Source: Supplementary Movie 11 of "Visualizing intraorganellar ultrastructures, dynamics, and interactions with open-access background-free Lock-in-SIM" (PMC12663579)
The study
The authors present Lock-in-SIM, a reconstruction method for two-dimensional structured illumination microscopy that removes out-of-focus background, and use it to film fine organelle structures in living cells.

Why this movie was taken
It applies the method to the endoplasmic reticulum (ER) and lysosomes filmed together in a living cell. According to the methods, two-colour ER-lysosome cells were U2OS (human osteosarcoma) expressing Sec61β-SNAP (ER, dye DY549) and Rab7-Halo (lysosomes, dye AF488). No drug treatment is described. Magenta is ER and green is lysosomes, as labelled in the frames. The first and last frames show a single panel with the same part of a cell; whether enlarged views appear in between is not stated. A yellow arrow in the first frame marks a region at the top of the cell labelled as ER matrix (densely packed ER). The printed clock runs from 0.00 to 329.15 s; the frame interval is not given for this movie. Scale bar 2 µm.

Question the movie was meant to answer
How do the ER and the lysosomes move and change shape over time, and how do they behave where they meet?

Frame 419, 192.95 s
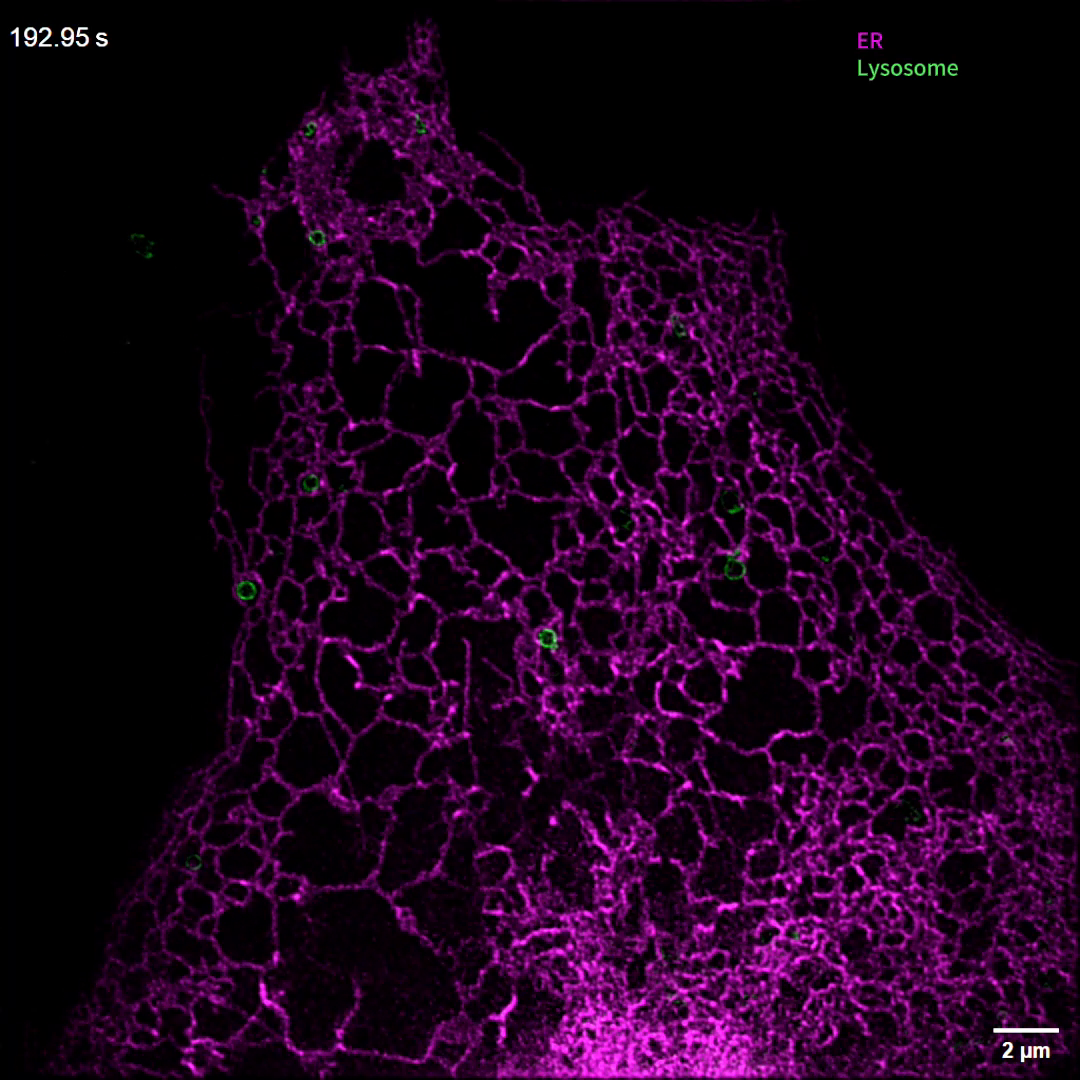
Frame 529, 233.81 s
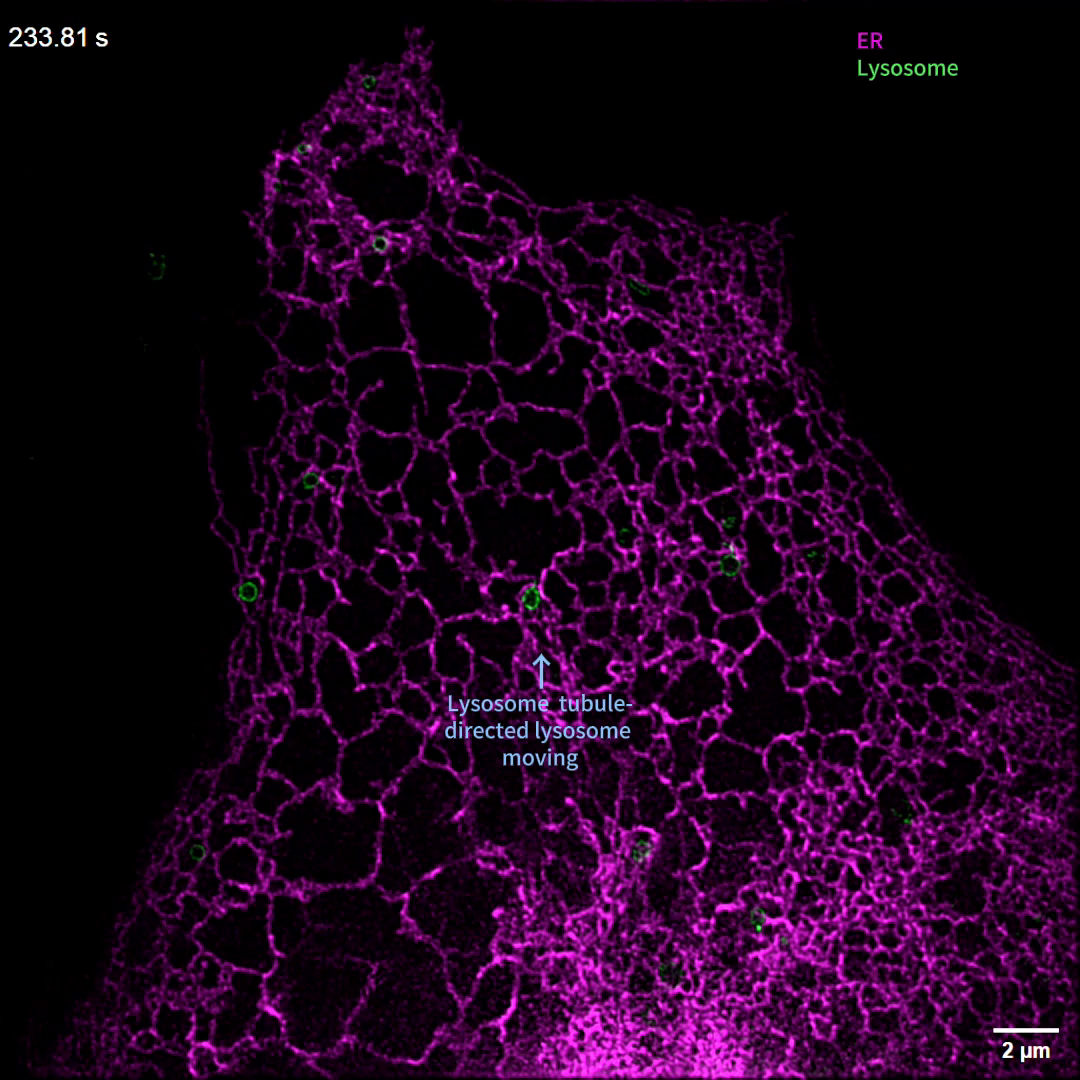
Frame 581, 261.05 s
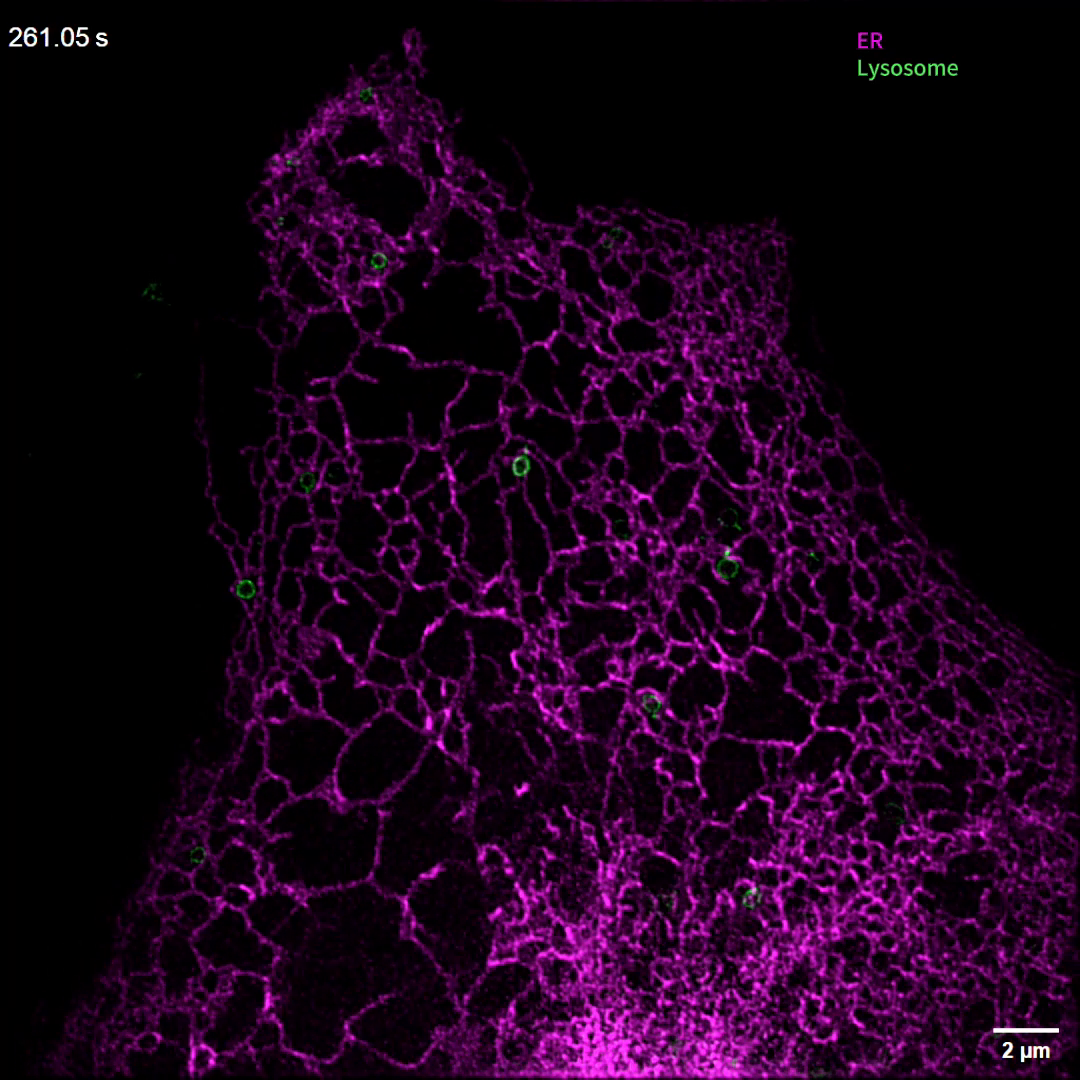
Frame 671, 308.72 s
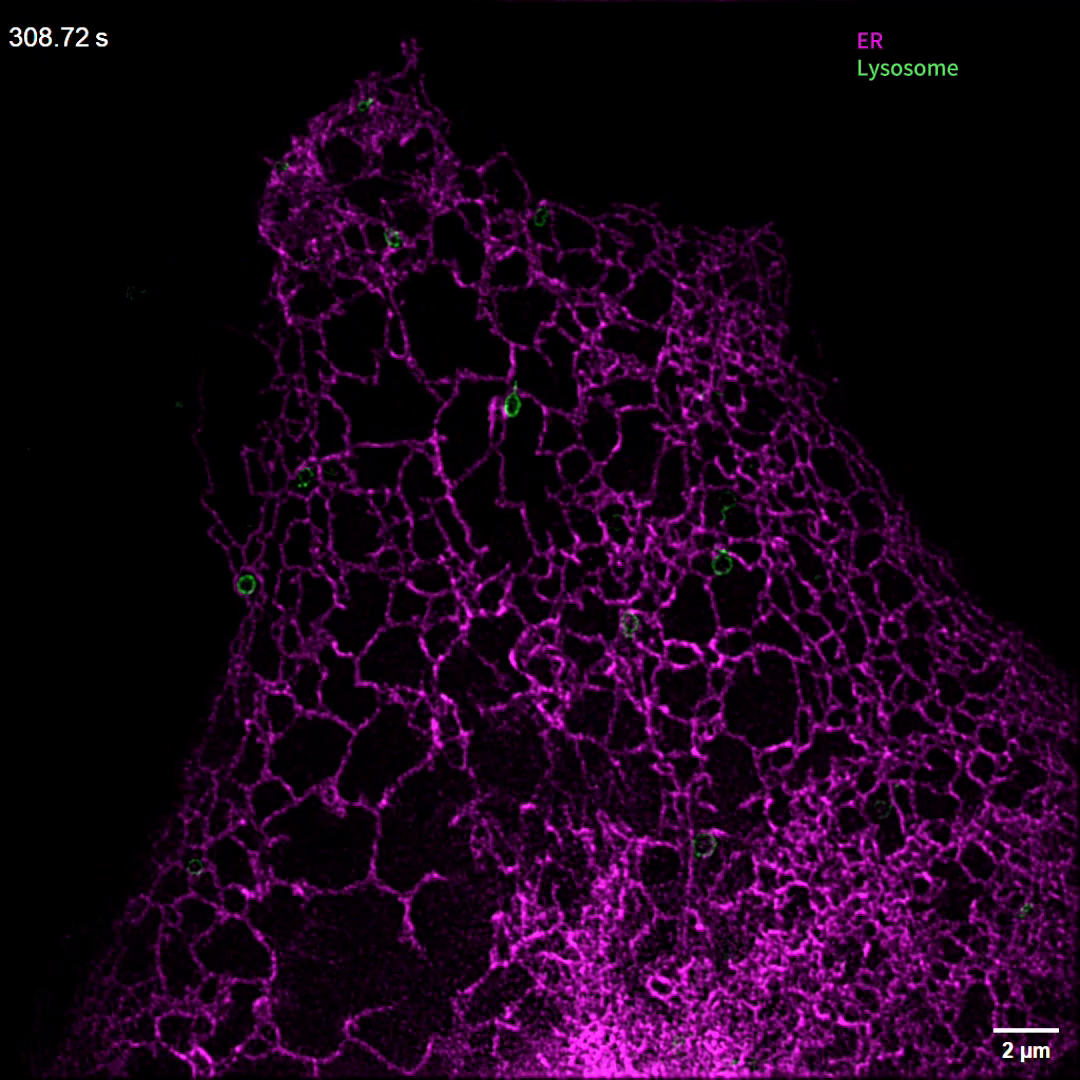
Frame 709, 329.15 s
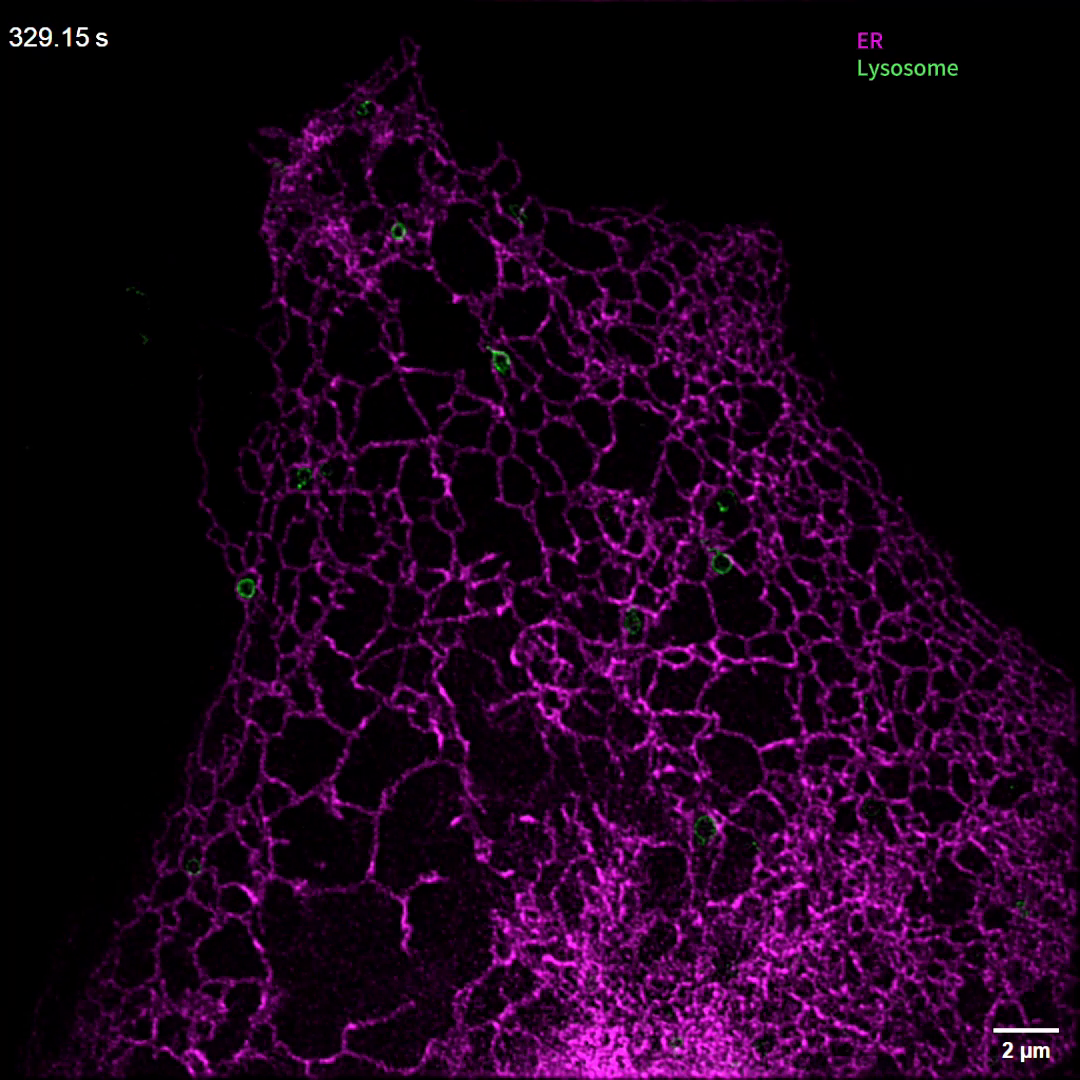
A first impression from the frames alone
A lysosome appears to tow a closed ER hairpin, not a single tubule, and the hairpin outlasts the run. Seen: by 241-247 s two ER strands run from the polygon rim to the back of the ring, through space that held no resolved ER tubule. From 254 to about 297 s they remain as a long, narrow pair of roughly parallel strands with the lysosome at or near the apex. After the lysosome creeps on, the narrow loops give way to shorter, rounder polygons by 329 s. Established: lysosome-ER contacts can pull out ER tubules, usually described as one tubule following the organelle. Inference: the contact here may sit on the side of an existing tubule, so pulling makes a two-stranded loop. That would add a narrow polygon without any tip fusion. The drag of two strands could also explain why the run falls to about a tenth of its speed. An earlier run at 123-125 s also showed a doubled strand, so this may be a recurring mode.

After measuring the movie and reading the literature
Some fast lysosomes trail two-stranded ER loops
In one cell, some fast lysosome jumps (6 of 13 by one scripted count, two of the lysosome runs clear by eye) leave two parallel strands of endoplasmic reticulum behind the lysosome instead of one, in one case as a loop lasting about 50 seconds; the source paper already pictures that case without commenting on the loop.

The decisive limits first. One cell was seen, the pull falls inside one 2.27 s interval, and neither microtubules nor tethers are labelled, so the cause of these loops is untested. No other movie gave an independent repeat (Movie 10 had no comparable run).

The endoplasmic reticulum (ER) is a net of thin tubules, and moving lysosomes are known to carry ER along. The first reader saw a lysosome trailing two strands as a closed loop. The picture is real. The polygon the lysosome crosses is dark through frame 543. The ring then jumps 1.7 µm in one interval, and the next image has two strands at all nine cross-sections, ending on the ring's two flanks. A second run, at 120-125 s, shows an existing single tubule becoming double behind a lysosome and single again within seconds. A third looks similar but has a high chance rate and is not relied on.

How often? Of 13 fast lysosome steps listed without regard to ER, 6 show one strand each side behind the ring, against 1.2 expected from the same places at other times. A first scoring rule gave 4 of 13 and missed the visible case, so the second rule was chosen with hindsight, and two hits belong to one run. Seven of 13 steps lack it, including earlier and later hops by the same lysosome. The claim is therefore 'some runs', not a rule.

The best explanation is that a lysosome lodged in an ER mesh carries the mesh's edge or junction forward, lengthening both sides. Run 2 suggests a junction pushed along a tubule that slides back. Two tubules growing along one track remains possible.

Two parts of the original claim fail. From about 254 s the left strand has left the ring and joined neighbouring ER; a bridge then closes the loop behind the lysosome. The loop lasts until about 297-300 s, but not as a towed hairpin. And drag does not explain the slowing: speed collapses at once on reaching the upper rim and rises again when the loop is longer.

The source paper pictures this run in Supplementary Fig. 29b, both strands visible, without describing a loop; Figs 25, 28, 30 and 31 do not point one out. ER hitchhiking on lysosomes (PMC8302662) and junction sliding with loop closure (PMC11494354) are established. What is left as new is their combination into a two-stranded loop; the most relevant papers could not be opened.

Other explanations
1. Two ER tubules grew along the same track, or one was pulled and one grew (about 18%). For: a free-ended tubule enters the same polygon left of the path at 537-547, and one interval hides the order. Against: both strands appear in one interval on opposite flanks of the ring with no free end seen by it; Run 2 starts from a single existing tubule.
2. Plain pushing from inside an ER loop without tethers: a version of the main explanation, not separable here. For: ER surrounds the ring before Runs 1 and 2. Against: weak ER ahead of the ring at 551.
3. Chance or sideways sweeping of existing tubules (about 12% for Run 1 or 2; likely enough for Run 3 and the ambiguous 319-323 and 533-537). For: chance rates reach 0.19 in some corridors. Against: Run 1's corridor was dark and its two-image chance rate is 0.028; Run 2's are 0.021-0.034.
4. Artefact: reconstruction ghosting, double edges, bleed, splice (under 5%). Against: strands 20-40 px apart move independently over more than 20 images; the ring moved only about 2 px from 551 to 555, so sequential colours cannot make them. Red on the ring may be bleed and is not relied on.

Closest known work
Nearest opened: PMC8302662 (passages). Reports ER hitchhiking on motile lysosomes in neurons and cites Arl8b and SKIP as required. Same: a moving lysosome carries ER. Left as new: the two-stranded form.
PMC11494354 (opened in passages): says new tubules grow by attachment to motile organelles, including lysosomes, and that membrane tension drives junction sliding and loop closure. Same: both ingredients, including the re-zipping in Run 2. Differs: no organelle-towed loop in the passages read.
PMC8355327 (passages): contacts with late endosomes and lysosomes remodel ER; suggests trafficking organelles cause sustained tubule curvature.
PMC10243584 (passages): review, nothing on loops there.
PMC12663579 (source, opened): pictures Run 1.
Not openable: PMC7744115 (Lu et al. 2020, lysosomes regulate ER structure), PMC7926257, PMC3608506. The last two ids were recalled and may be wrong; a check lists Friedman et al. 2013 as PMC3608491. Guo et al. 2018 seen only as a citation. These likeliest sources were not read, so absence from print is not established.

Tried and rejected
Drag as cause of slowing: rejected. Lysosome at the apex until 297 s: rejected. Whole-path pair count: 4 of 13, missed Run 1, so invalid as a null; revised count 6 of 13, revision made after seeing the first. Run 3 downgraded: high chance rate and pair present before the step. Run 1's own later hop (693-697) and its earlier one (491-529) scored no hit. ER on the ring as proof of a cap: not used, noisy and possible bleed. Tracker swaps identities in dense areas, used only to list steps. Movie 10: no comparable run.

